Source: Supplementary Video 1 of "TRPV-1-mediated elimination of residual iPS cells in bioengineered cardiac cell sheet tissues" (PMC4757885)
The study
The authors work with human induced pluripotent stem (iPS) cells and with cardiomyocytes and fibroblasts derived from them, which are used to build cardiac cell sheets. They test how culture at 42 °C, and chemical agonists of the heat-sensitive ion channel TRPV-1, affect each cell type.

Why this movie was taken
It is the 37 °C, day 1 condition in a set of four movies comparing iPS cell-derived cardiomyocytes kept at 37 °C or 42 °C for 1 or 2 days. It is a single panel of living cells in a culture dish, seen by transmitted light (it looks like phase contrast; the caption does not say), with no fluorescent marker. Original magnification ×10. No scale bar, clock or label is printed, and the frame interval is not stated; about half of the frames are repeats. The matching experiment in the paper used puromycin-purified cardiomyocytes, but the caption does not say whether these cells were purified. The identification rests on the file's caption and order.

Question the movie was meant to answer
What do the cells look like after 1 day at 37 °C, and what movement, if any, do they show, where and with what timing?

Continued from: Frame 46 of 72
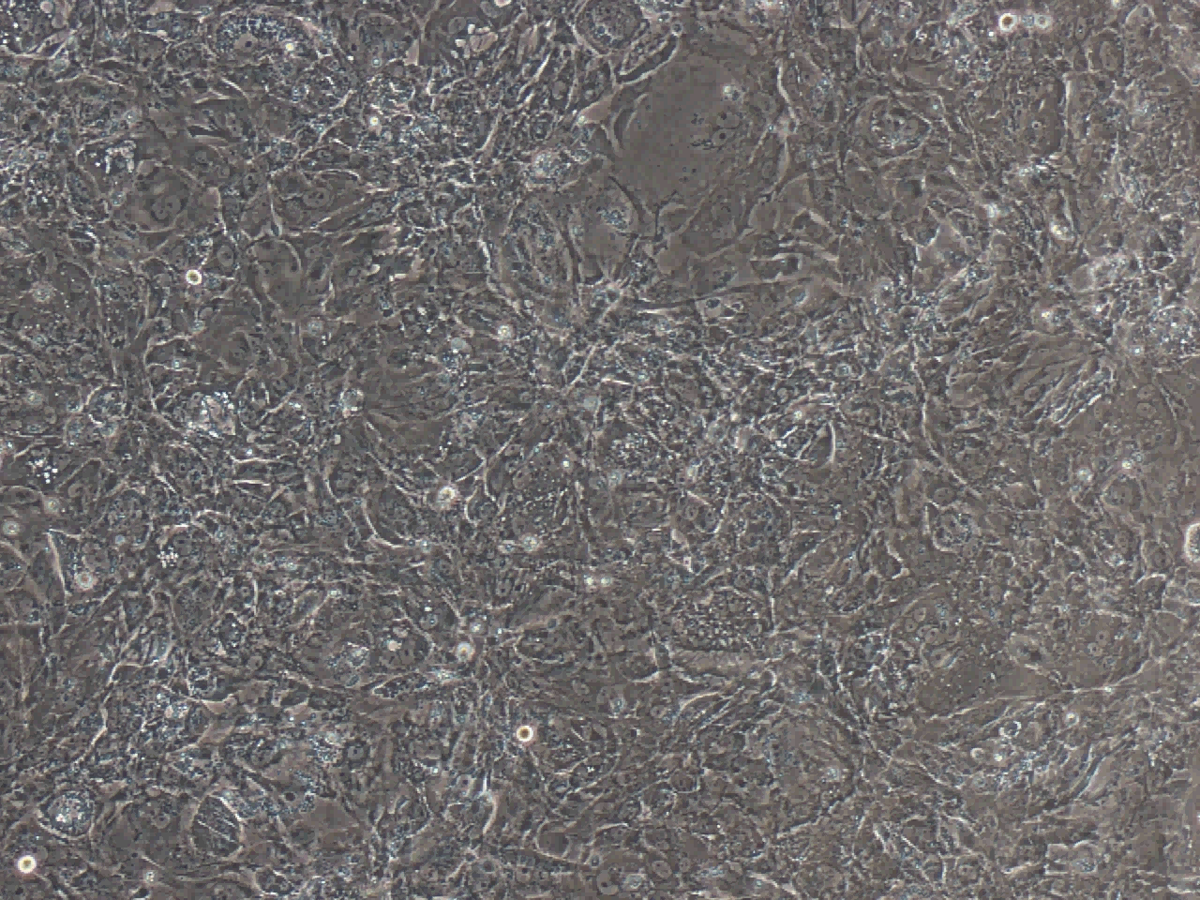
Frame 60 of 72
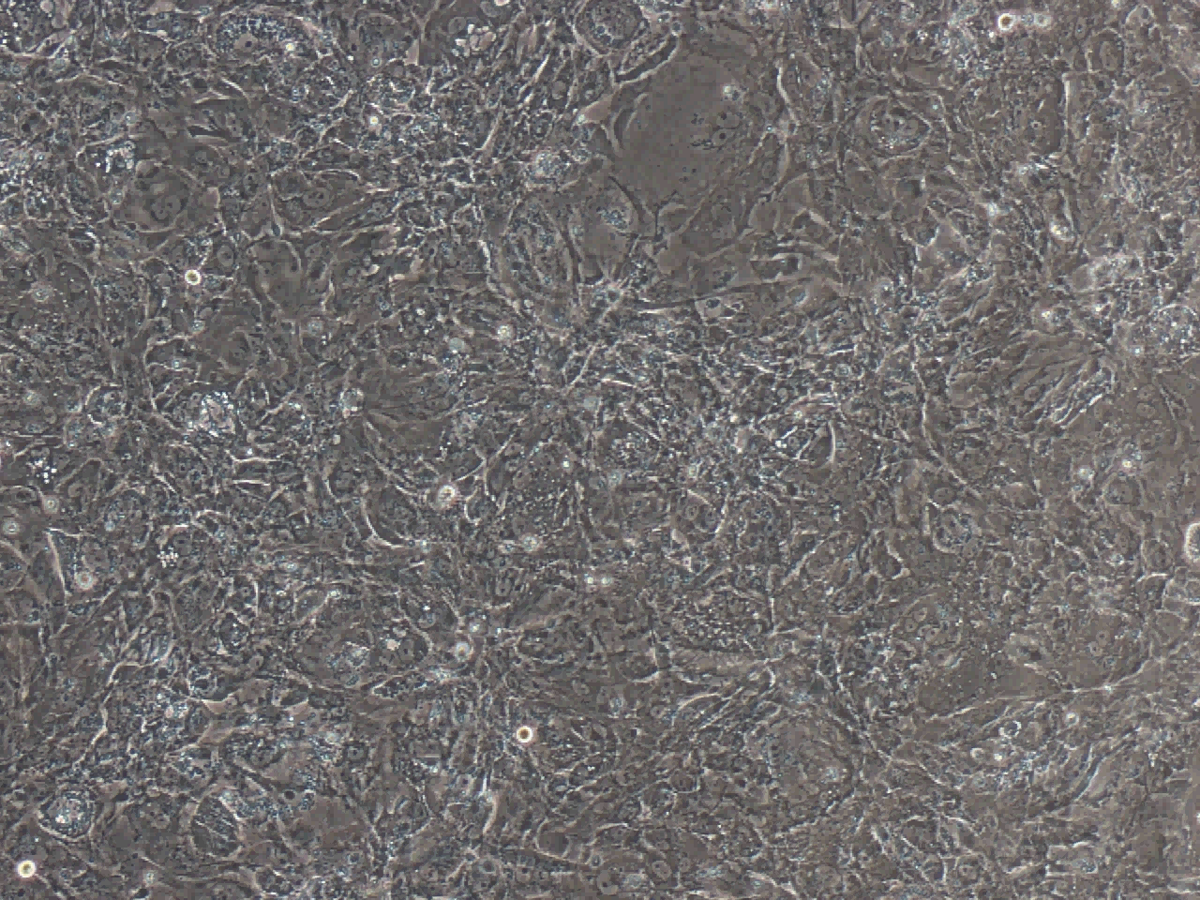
The layer contracts for the fourth time, when its rhythm predicts. It rests through frame 59; then, within one frame, patches across the whole view pull to about three quarters of their peak displacement. The central granular cells draw together, refractile bodies lying on contracting cells are carried with them, and the one beside the droplet-rich cell again moves outward. The broad, smooth area stays still.

Onsets have now come 17, 18 and 18 frames apart, and every time the distant patches start in the same frame. Regular and synchronous beating fits a coupled cardiomyocyte network paced from one source: after each rest the pacing cells would reach threshold, gap junctions would spread the depolarisation, and calcium would re-engage the myofibrils. The electrical steps are inferred. No rate in seconds follows without the frame interval. Contacts hold.

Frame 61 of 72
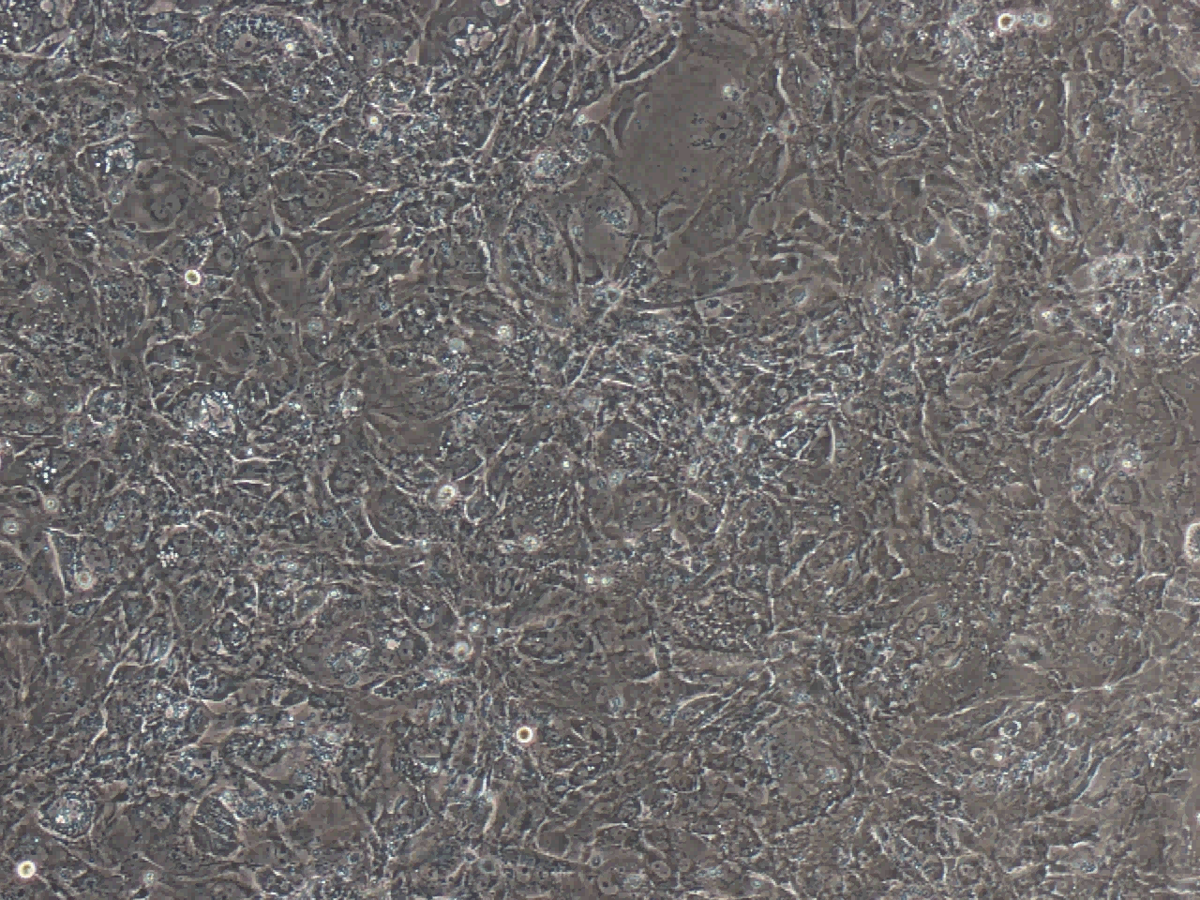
The fourth contraction rises to its peak. The patches move further in the same directions, and the central granular cells and the refractile body beside the droplet-rich cell stand at their greatest displacement. On the far side of the layer the two kinds of cell can be compared: the bundle of parallel processes has been drawn along by this beat, whereas the long border running between thin, spread cells and the fine strands meeting at a bright point hardly follow the pull. Crisper granules everywhere come from a refresh of the compressed image.

So the beat reaches this side too, but unevenly. The moving processes belong to contracting cells or are attached to them, and the thin, spread cells are probably passive or tightly anchored. They could be stromal cells or cardiomyocytes with few organised myofibrils; shape alone does not decide. Contacts between moving and still cells hold.

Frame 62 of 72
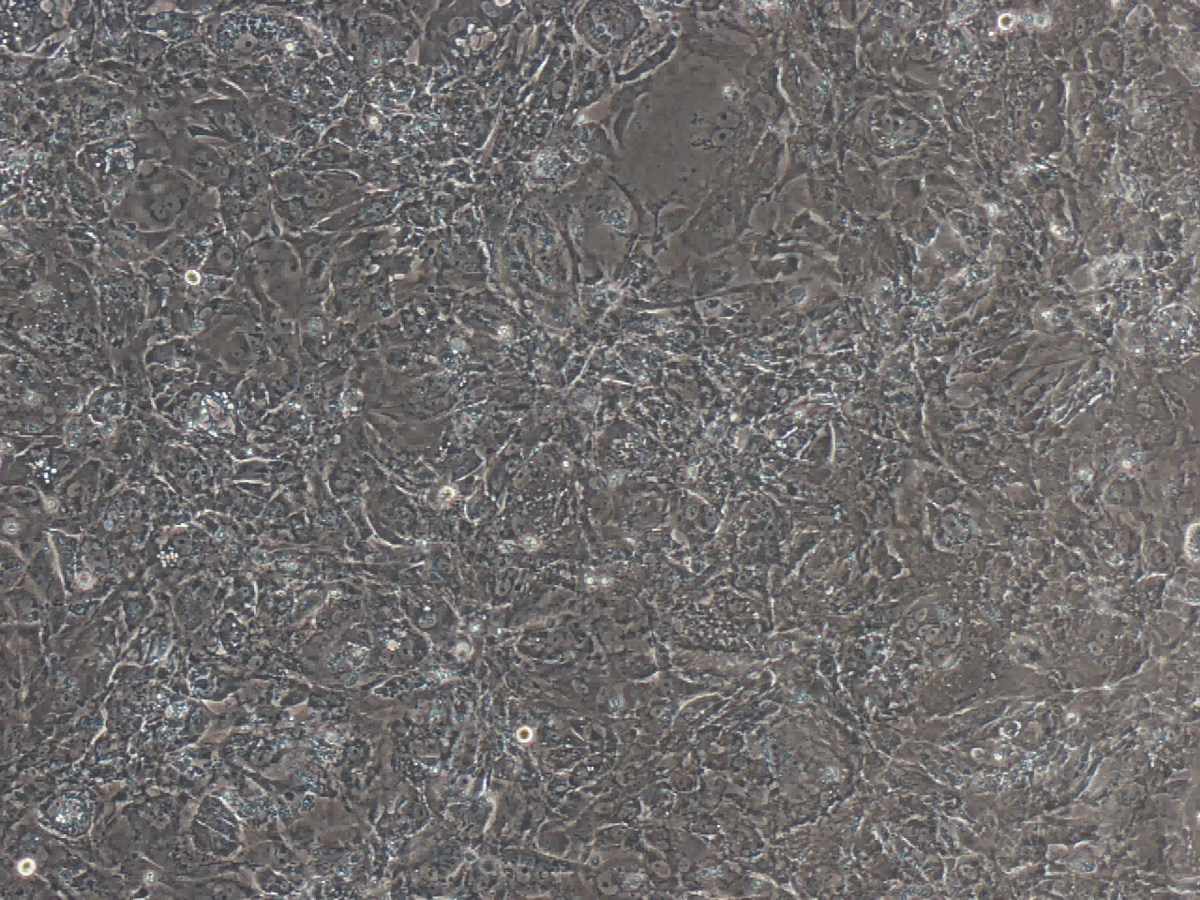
The layer begins to relax from its fourth contraction. The patches give back about a third of their peak displacement in this step: the central granular cells spread apart, the curved borders between neighbours slide back a little, and the refractile body beside the droplet-rich cell moves roughly halfway home. Groups in all parts of the view release together, and the broad, smooth area does not move.

Calcium has probably started to fall, so that fewer cross-bridges hold the myofibrils and the stretched neighbours can pull the cells back. This beat has almost no plateau, unlike the second and third, which held near their peak for an extra frame. With so few frames per beat, that difference may only reflect when each frame was taken and need not mean a shorter contraction. Cells remain joined and none newly rounds up.

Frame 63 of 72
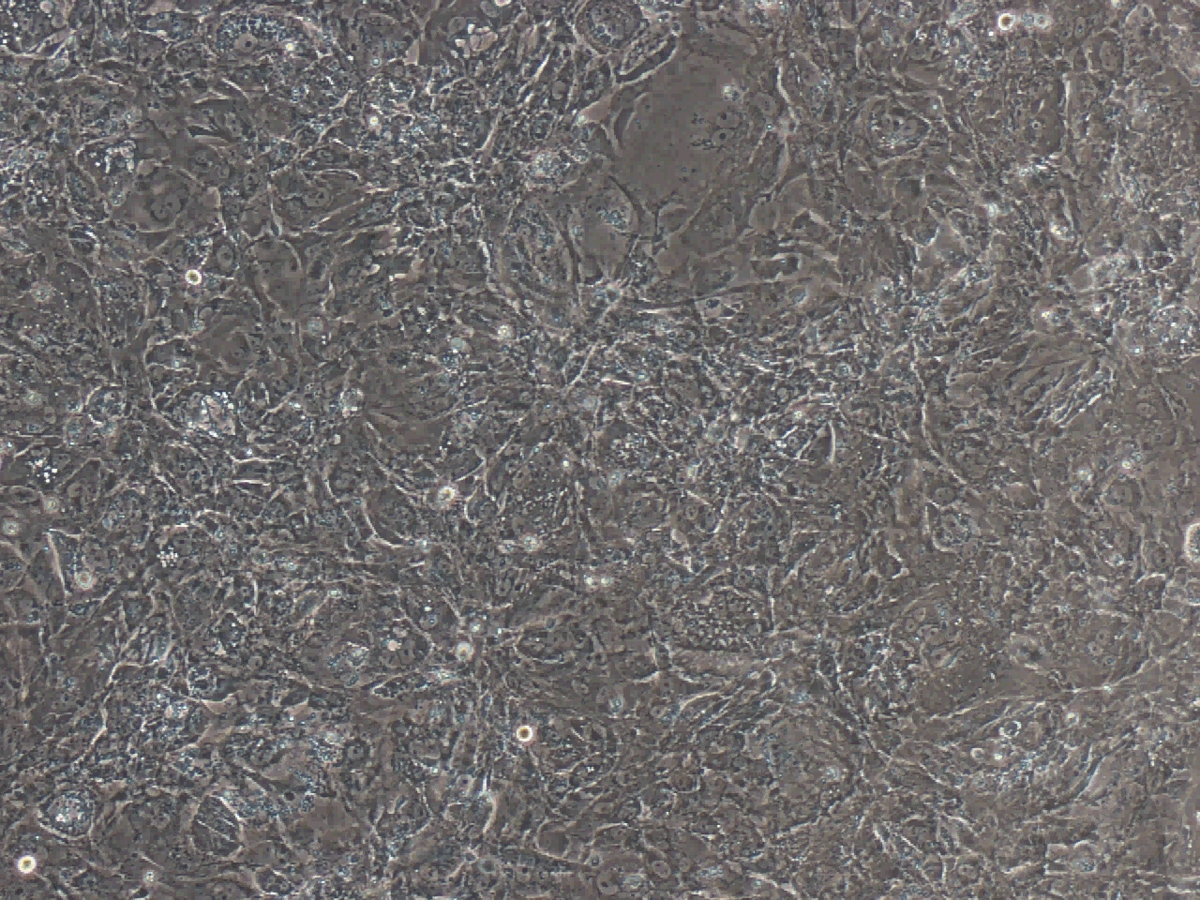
The layer completes most of its relaxation. In this step the patches fall from about two thirds to roughly a fifth of their peak displacement, all over the view. The refractile body beside the droplet-rich cell returns almost to its resting place, the large droplet-laden cell slides back with its neighbours, and the paired granules regain their spacing. The tight droplet cluster and the broad, smooth area, which were never drawn in, remain still.

The second, third and fourth beats have reached this stage 18 frames apart, so the timing of release is as regular as that of onset. SERCA and the sodium-calcium exchanger are probably lowering calcium in all the connected groups together, cross-bridges release, and stretched neighbours recoil. Because cells as unlike as the droplet-laden and the finely granular ones move in step, the mechanical beat is shared widely, whether each cell shortens itself or is pulled by others. Contacts hold.

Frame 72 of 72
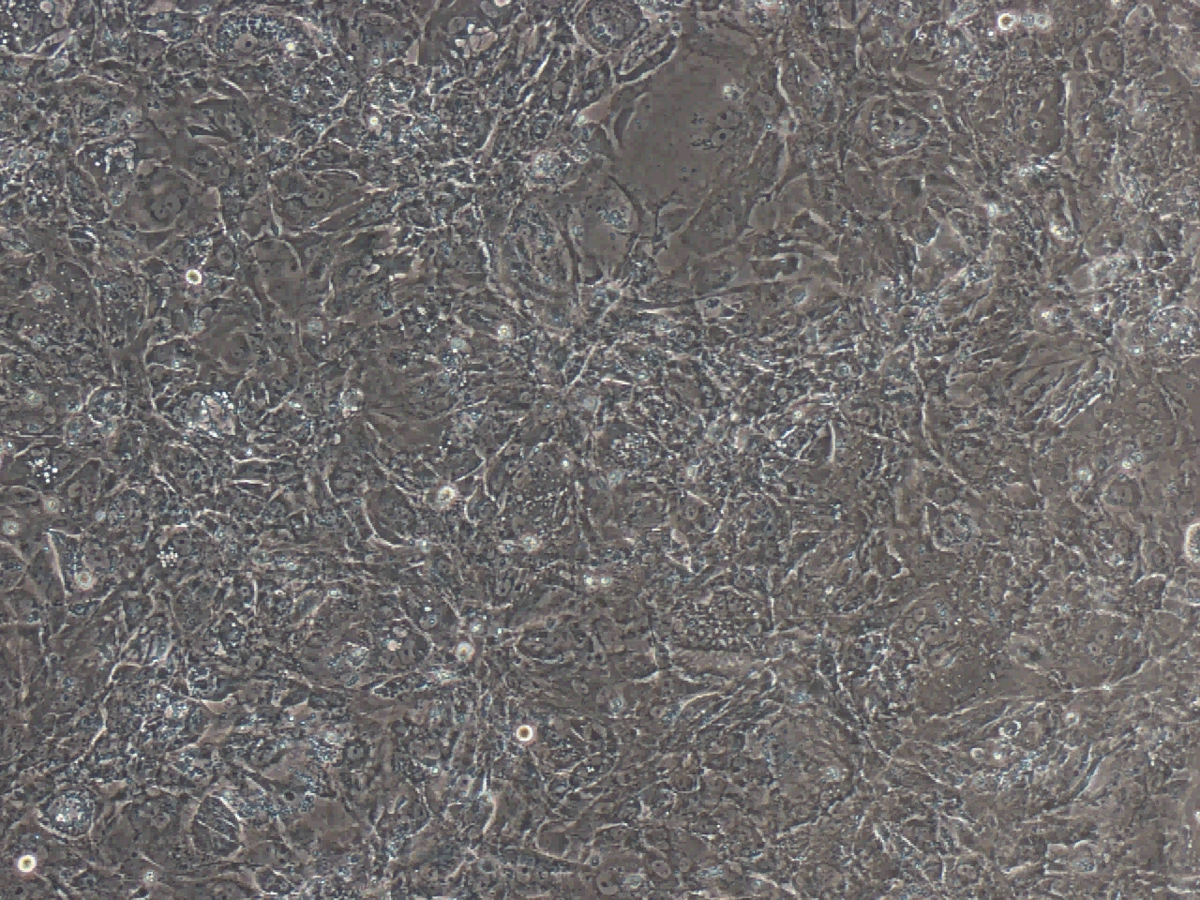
The sheet settles back to rest and stays there to the end of the movie. The last fifth or so of the contraction fades over the first frames of this interval, and no new pull begins. At a spacing of 17 to 18 frames the next beat would fall after the recording ends, so this quiet is the normal rest of the rhythm. Calcium is probably low while the pacing cells drift back toward threshold, though neither is seen.

Taken together, this 37 °C layer is attached, nearly confluent and beating spontaneously. Four contractions recruit many separate patches across the view within the same frame, pull toward the same local centres each time, and relax fully. The broad, smooth area and some other spread cells never take part visibly; their shape cannot tell poorly contractile cardiomyocytes from other cells. Contacts hold throughout, with no visible increase in rounded cells.

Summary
Human iPS cell-derived cardiomyocytes, possibly with other cells, form an attached, nearly confluent layer that beats spontaneously at 37 °C. In such cardiomyocytes generally, an action potential raises calcium, myofibrils shorten, and gap junctions recruit neighbours; SERCA and the sodium-calcium exchanger then lower calcium and the cells relax. Here many separate granular patches across the view contract together.

Four contractions begin at frames 7, 24, 42 and 60, spaced 17, 18 and 18 frames apart. Each rises to its peak in about two frames, sometimes stays there for one more, falls back quickly over the next one to three and then tapers into a long rest. The shifts are small, mostly up to about a tenth of a nuclear width, but the same patches move in the same directions every time and return to the same places. Patches pull toward several local centres and stretch the cells between them. The broad, smooth area, a tight droplet cluster and some thin, spread cells stay almost still. Contacts held, and no wave of rounding or detachment appeared by frame 72.

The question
The movie answers it. After one day at 37 °C, the cells are well spread and joined to their neighbours, with clear nuclei, many droplets and only a few refractile, probably dead or loose, bodies. They show regular, synchronous beating: four contractions, at frames 7, 24, 42 and 60, visible over roughly half of the layer or more and starting in distant patches within the same frame. Full relaxation follows each of them. The unstated frame interval prevents a rate in seconds, and still cells cannot be assigned an identity. This movie alone cannot show any effect of 42 °C. The companion movies of 37 °C for two days and 42 °C for one day also show widespread repeated contractions, about 16 and about 25 frames apart, but those spacings can be compared only if all were recorded at the same frame rate and temperature.

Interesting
First, the beat is synchronous but mechanically patchy: many local centres pull at once, with no travelling front resolved. In sheets of such cells, an excitation that crosses the layer can likewise evoke contraction at several sites [PMC7511828]. A shared pacemaker with fast gap-junction spread is therefore the likeliest reading, and I am fairly confident of the synchrony. High-speed voltage or calcium imaging would find the pacing site and the front; a gap-junction blocker should break the patches out of step.

Second, some cells stay still through every beat beside moving neighbours, the broad, smooth area most clearly. They may be non-cardiomyocytes, cardiomyocytes with few myofibrils, or cells anchored too firmly to be dragged; I am unsure which. Calcium imaging followed by staining for troponin T, vimentin and connexin 43 would separate these.

Third, thin processes in several places converge on a point or fan outward, and some of these bundles are tugged with every beat while others hardly move. Repeated pulling could help to align them, though growth around clumps at seeding would look similar. My confidence is low. Sarcomeric α-actinin and actin staining would identify the cells, and traction force microscopy, or stopping the beat with a myosin inhibitor such as blebbistatin, would test the role of tension.

